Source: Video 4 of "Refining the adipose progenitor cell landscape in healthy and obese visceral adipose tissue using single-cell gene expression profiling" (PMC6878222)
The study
The authors use single-cell RNA sequencing to sort adipose progenitor cells (Sca1-positive, CD31/CD45/Ter119-negative) from mouse epididymal fat into clusters, isolate the clusters by flow cytometry with CD55, CD81 and CD9, and compare how they grow and differentiate in culture.

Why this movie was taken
It is one of five matching movies, one per sorted cluster; this one is cluster 5 (CD55 high, CD81 high). Primary cells from adult male FVB mice were grown to confluence in a 96-well plate, then switched to medium with insulin and rosiglitazone to induce adipocyte differentiation. Single panel, IncuCyte ZOOM: grey is the transmitted-light view of the cells; red is BODIPY 558/568 C12, a lipid stain present in the medium during culture. A diffuse red haze at the field edges is already there in the first frame; the paper does not comment on it. The printed clock gives time after induction, from day 0, 0:00 to day 7, 12:00. Scale bar 300 µm; field 1.70 x 1.27 mm.

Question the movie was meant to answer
After induction, do cells of this cluster accumulate lipid, and if so when, in how many cells, and how much?

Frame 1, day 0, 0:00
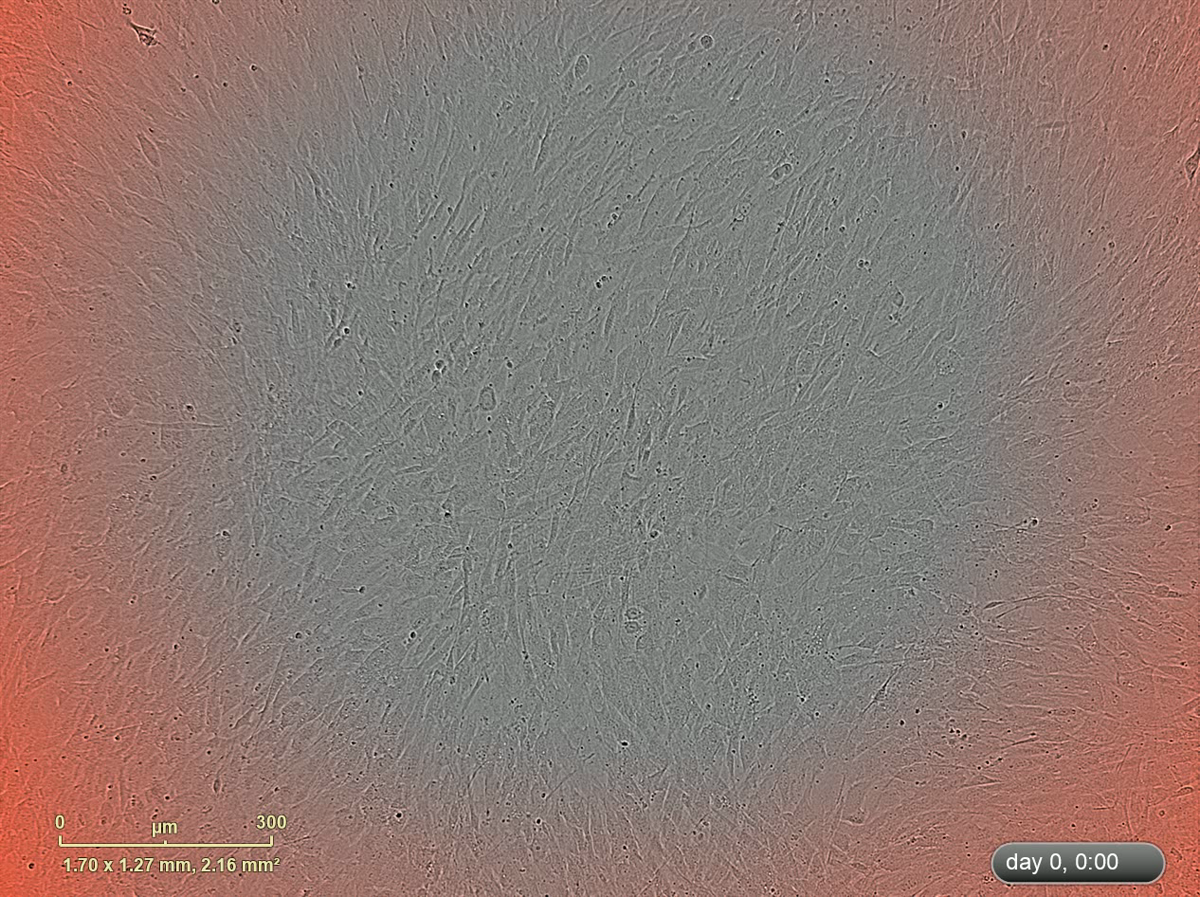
These are adipose progenitors from mouse epididymal fat, stromal cells that can either remain fibroblast-like or commit to storing fat. Rosiglitazone activates PPARγ, the transcription factor that drives the adipocyte program, while insulin promotes glucose uptake and lipid synthesis and restrains lipid breakdown. In a cell that responds, fatty acids are esterified to triglyceride and packed into droplets. BODIPY C12 is itself a fatty acid analogue, so it should concentrate in those droplets as they form. The test is whether CD55-high, CD81-high cells take this path. In other work, CD55-positive, DPP4-positive progenitors look less committed and often respond weakly to minimal induction, so a poor response is plausible here, but the frame cannot yet say.

At induction the cells are undifferentiated. They form a continuous sheet of thin, spindle-shaped cells, aligned with their neighbours in sweeping local swirls, as crowded fibroblasts do. None has visibly rounded up around droplets, and no cell carries punctate BODIPY signal. The scattered small dark, round bodies lack the stain and are probably debris or dying cells. The smooth stain-channel haze at the margins ignores cell outlines, so it is probably background rather than stored lipid, though it could hide faint early droplets there.

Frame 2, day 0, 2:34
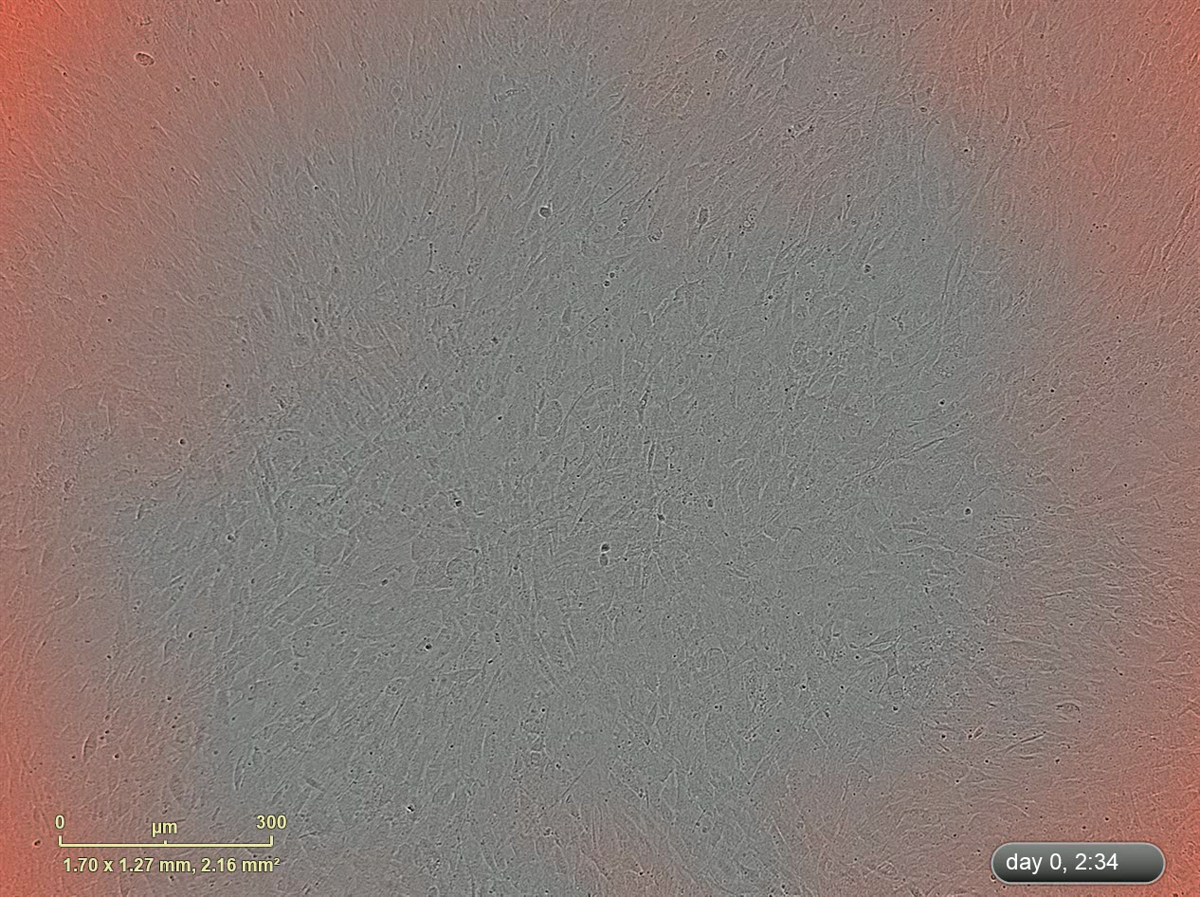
The progenitors have not visibly begun to store fat two and a half hours after induction, which is expected this early. Rosiglitazone can bind PPARγ and start changing transcription within hours, but a cell must then build up enough uptake, esterification and droplet-coating proteins before lipid becomes visible, which in other adipocyte cultures usually takes a day or more. Any response so far is therefore probably transcriptional and beyond what these images can report.

The cells still form a confluent, aligned sheet of spindle shapes, with no rounding and no BODIPY puncta inside them. Insulin and rosiglitazone have not caused obvious early detachment or death. The stain-channel haze has changed outline, receding in places and advancing in others, without following any cell borders; this supports reading it as background rather than lipid uptake. The absence of droplets now says nothing yet about whether this cluster can differentiate.

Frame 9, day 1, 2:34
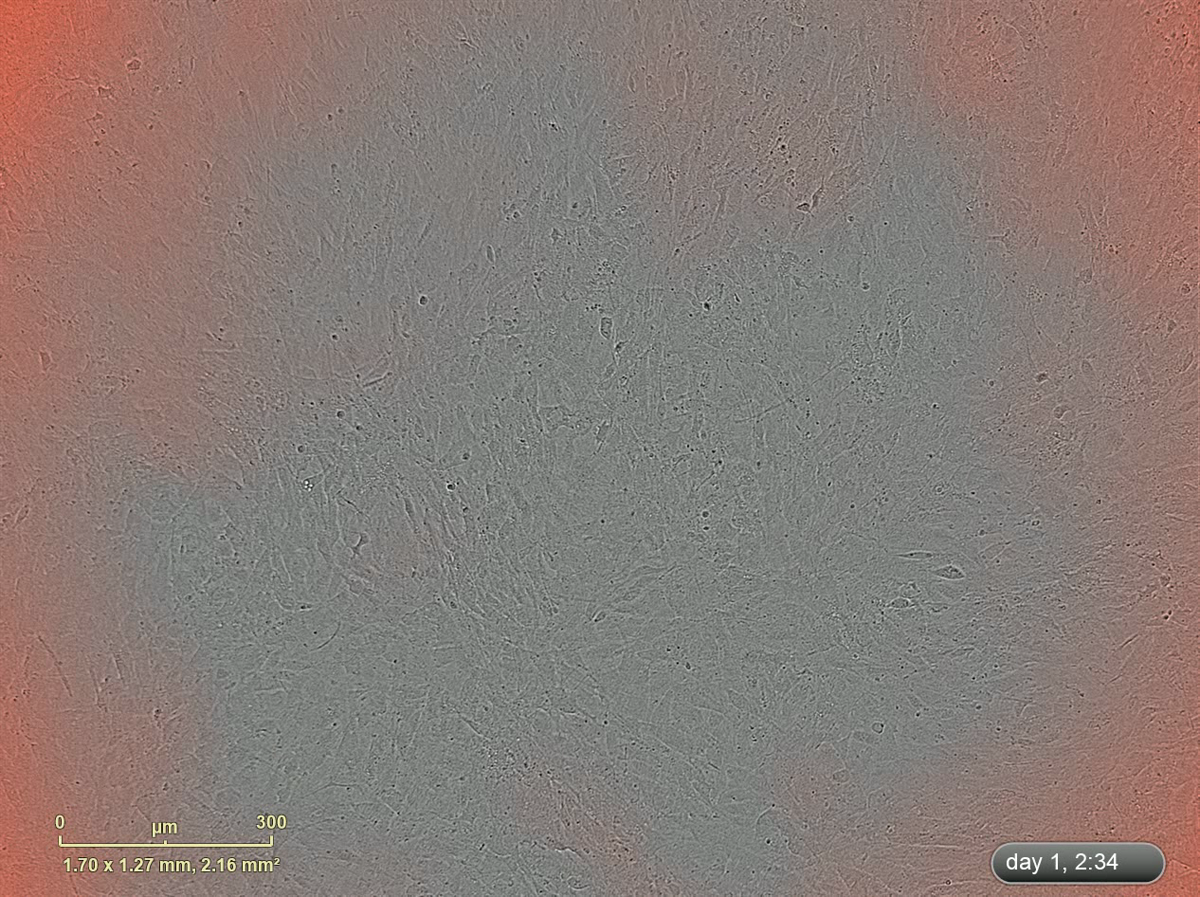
The progenitors have still not visibly begun to store fat a full day after induction. No cell carries discrete BODIPY puncta or has rounded up around droplets, and the confluent sheet of thin, elongated cells persists. That fits the lag expected while PPARγ targets build up, but would look the same in cells that are not responding, so one day does not separate slow from resistant.

The sheet is not static. A few darker, sharply outlined cells, spindle-shaped or angular, stand out in different places at different times and do not accumulate. They are probably cells briefly contracting or crawling over their neighbours, though images hours apart cannot trace individuals or exclude division. The sheet remains continuous, so there is no sign of widespread death. Fine granularity in some areas lacks matching puncta and could be vesicles or debris. The stain haze still shifts without a steady rise or cell-shaped pattern, so it gives no evidence of lipid uptake.

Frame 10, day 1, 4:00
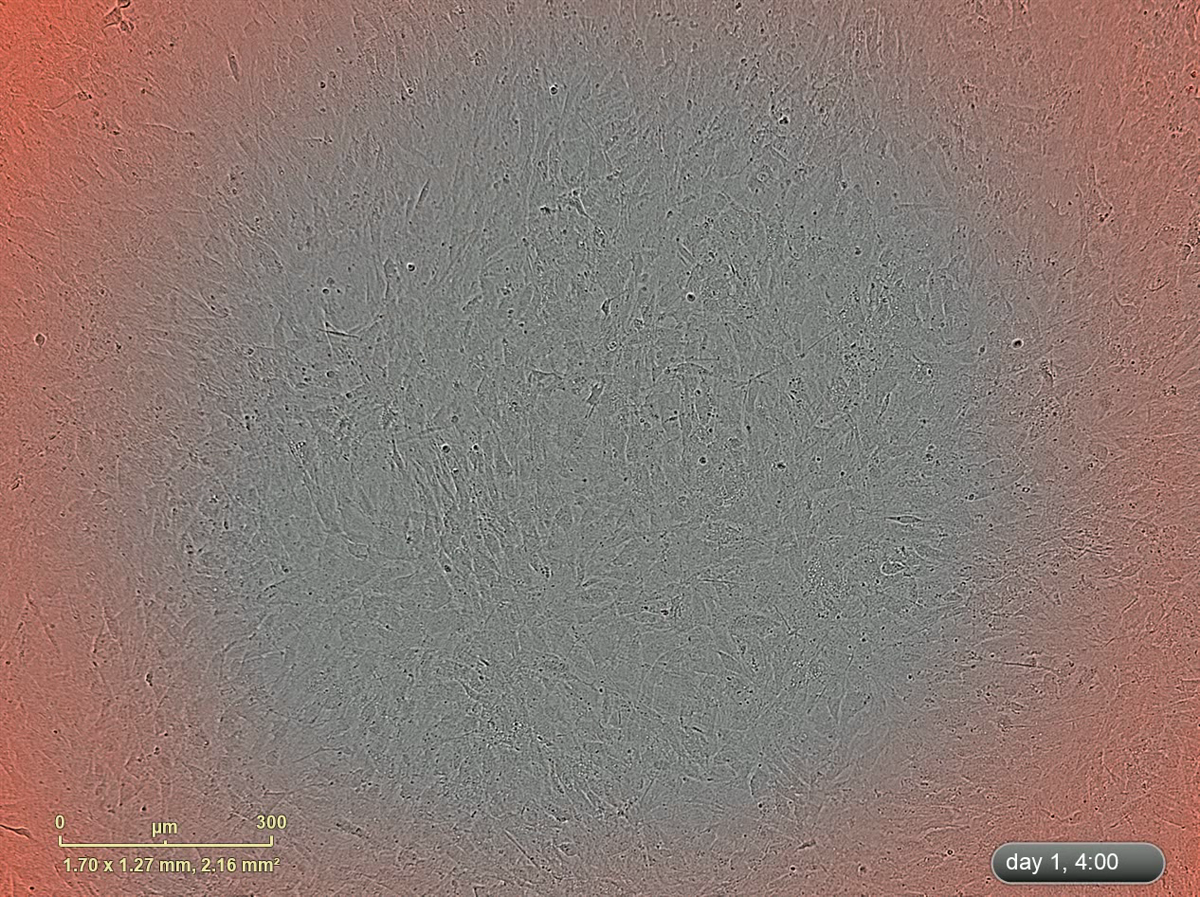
The progenitors have still not visibly started to store fat. The sheet remains confluent and spindle-shaped, and no cell has gained discrete BODIPY puncta. Ninety minutes is short against the days that droplet build-up usually takes, so this adds little about whether the cluster can differentiate.

Individual cells do change shape on this timescale. Of three neighbouring dark-edged cells in the lower right of the sheet, a slender spindle and a more rounded cell appear to persist once the shift of the whole field is allowed for, while the plump cell beside them no longer stands out. It has probably flattened back into the sheet or crawled away, which suggests brief contraction or movement rather than adipocyte rounding.

Clusters of fine, refractile granules look clearer in a few cells, but the whole image is also crisper, so focus may account for this. They could be vesicles or tiny early droplets; without matching stain they are not evidence of lipid. The haze has redistributed into a smooth ring that crosses cell borders, still consistent with background.

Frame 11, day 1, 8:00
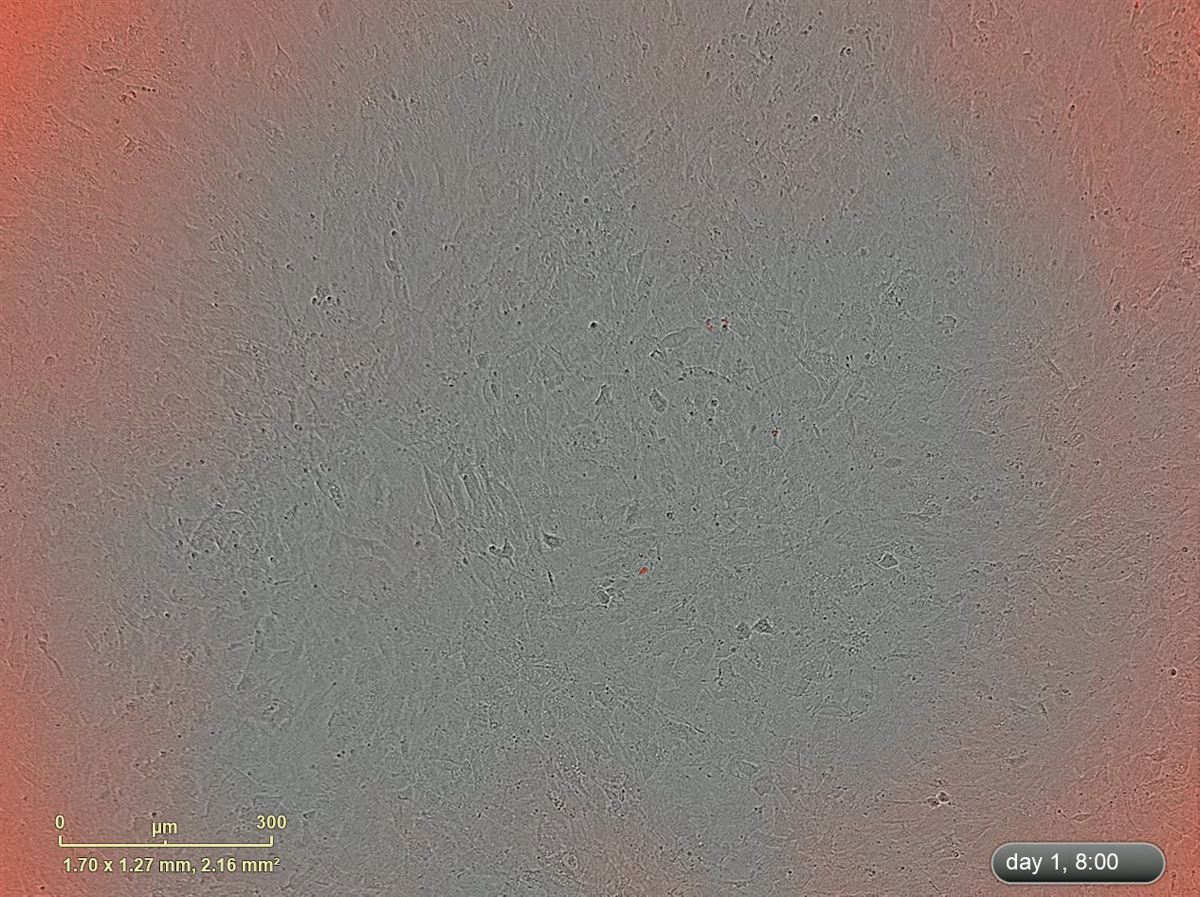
The first compact BODIPY signals have appeared, at about four sites in the middle of the sheet. The stain is now concentrated in something cell-sized or smaller, unlike the smooth haze. If these are droplets, a very few cells have begun esterifying fatty acid into triglyceride at about 32 hours, plausibly the most committed members of the cluster. However, several spots coincide with small, dark, round bodies like those present since induction, so dying cells or debris taking up this lipophilic dye is at least as likely. Persistence and growth within a spread cell would favour droplets.

Nearly every other cell remains in the confluent, elongated sheet without puncta. Several compact, angular cells with sharp outlines now stand out near the centre, but most lack BODIPY signal. They are probably contracting or moving cells, perhaps some preparing to divide or changing shape early in differentiation; a single frame cannot tell. Any lipid response is therefore rare so far.

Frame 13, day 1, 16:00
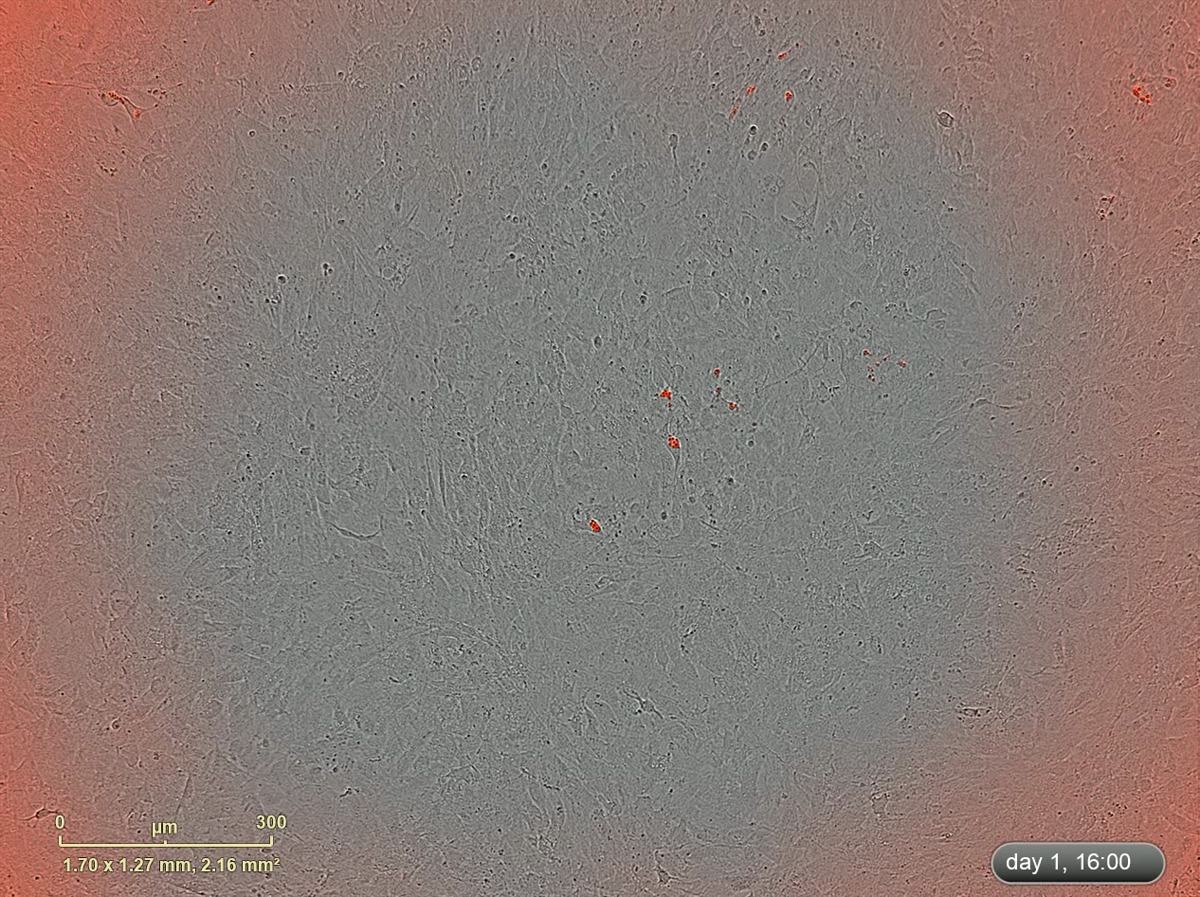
A small minority of progenitors has probably begun storing lipid by about 40 hours. BODIPY signal has gone from about four faint sites to around ten cell-sized groups, and the central ones are larger and stronger. Marked cells stay near the first central sites, probably the same cells, while others have appeared toward the upper margins. Some signals form clusters of spots within a cell-sized area, and a few lie along elongated, still-spread cells, as expected when PPARγ-driven uptake and esterification fill new droplets before a cell rounds up.

The earlier suggestion that debris was at least as likely now looks weaker for most sites: the signal persists and grows, while many small, dark, round bodies remain unstained. Dye-loaded dying cells could still explain a few.

Most of the sheet remains fibroblast-like and without puncta. The response is therefore patchy, perhaps because a few cells were closer to commitment; whether the others are slow or resistant remains open.

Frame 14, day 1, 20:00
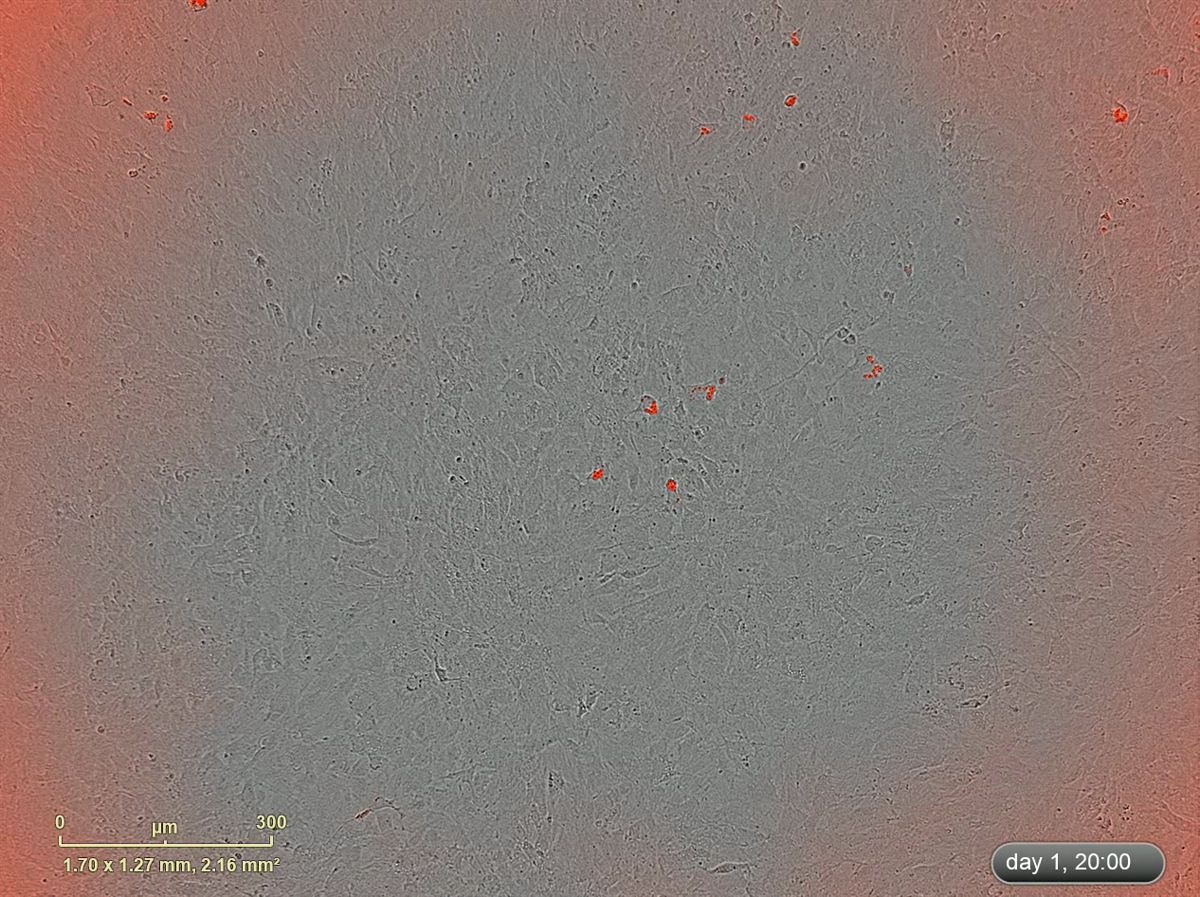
The few lipid-storing cells are probably consolidating their stores, with little new recruitment. BODIPY-marked sites number roughly a dozen, only slightly more than four hours ago, including one newly in view at the top-left edge and faint signal along a spindle-shaped cell at lower left. Right of centre, puncta that were strung out now sit in a compact, stronger cluster, as if the cell had enlarged its droplets or drawn in its processes.

Several marked cells in the centre appear to have moved tens of micrometres relative to one another, more than a field shift explains. If matched correctly, they are still motile, so droplet storage has begun before they settle as rounded adipocytes. Drifting debris or rare dye-loaded phagocytes escaping the CD45 exclusion remain possible.

The rest of the sheet stays spread and fibroblast-like. Granular clusters at lower right lack clear matching puncta, so most cells show no detectable lipid response at 44 hours.

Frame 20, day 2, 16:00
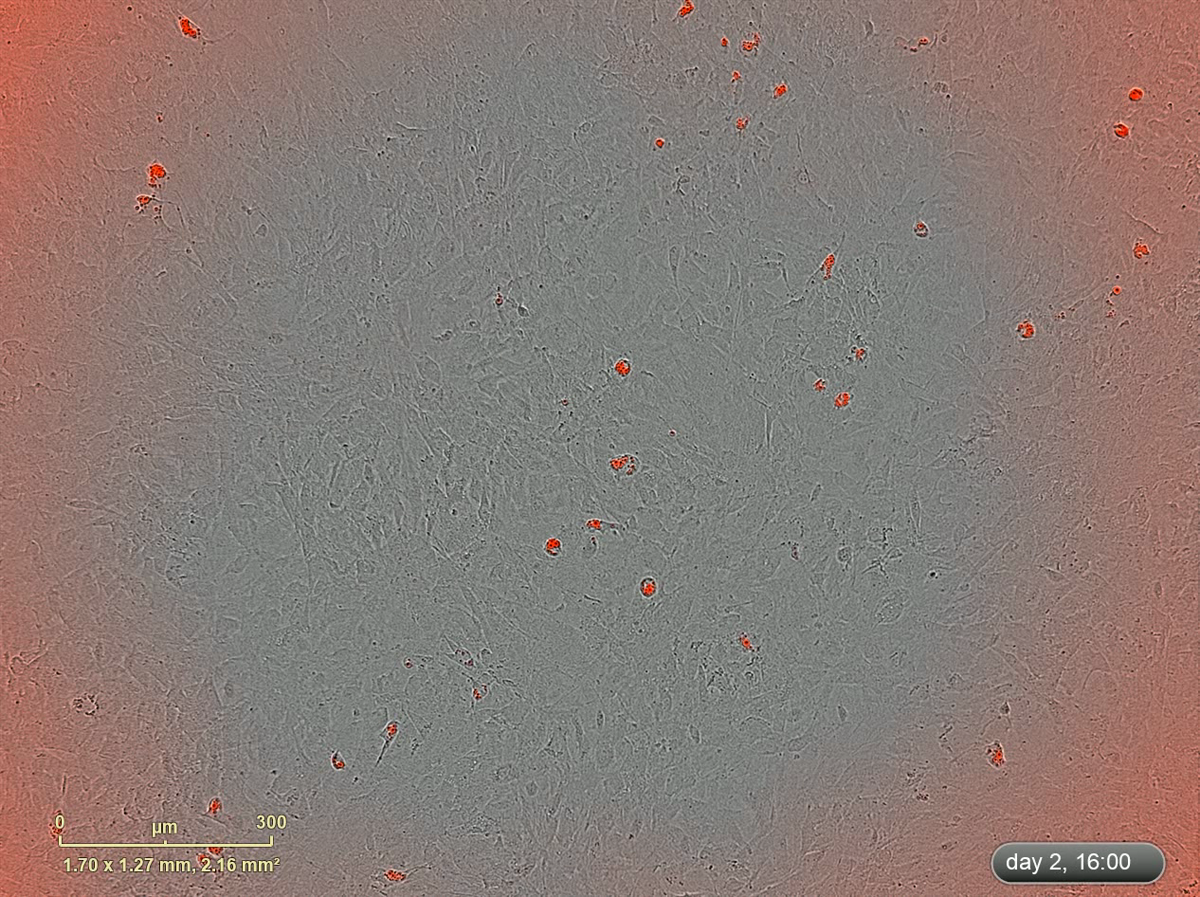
More progenitors are now entering the lipid-storing state, and the early responders are becoming adipocyte-like. BODIPY-marked sites rise from about a dozen to roughly 30 by 64 hours, so the slow recruitment noted earlier was only temporary.

The central marked cells kept moving while they filled, some with a trailing process until about 53 hours. After that, three of the five stayed within about 20 µm and became compact and round, packed with stained droplets, while the other two still travelled about 45 µm and kept a less regular outline. In other adipocyte models, actin and adhesion remodelling accompanies such rounding; here that mechanism is a guess. Persistent, filling cells make debris an unlikely explanation for most sites, though rare phagocytes remain possible.

At lower right, granular cells first carried little stain, then one gained strong BODIPY signal over several hours. At least some of the earlier granules were therefore probably early droplets, although neighbouring granular cells remain mostly unstained. The surrounding sheet stays fibroblast-like, so responders are still a small, scattered minority.

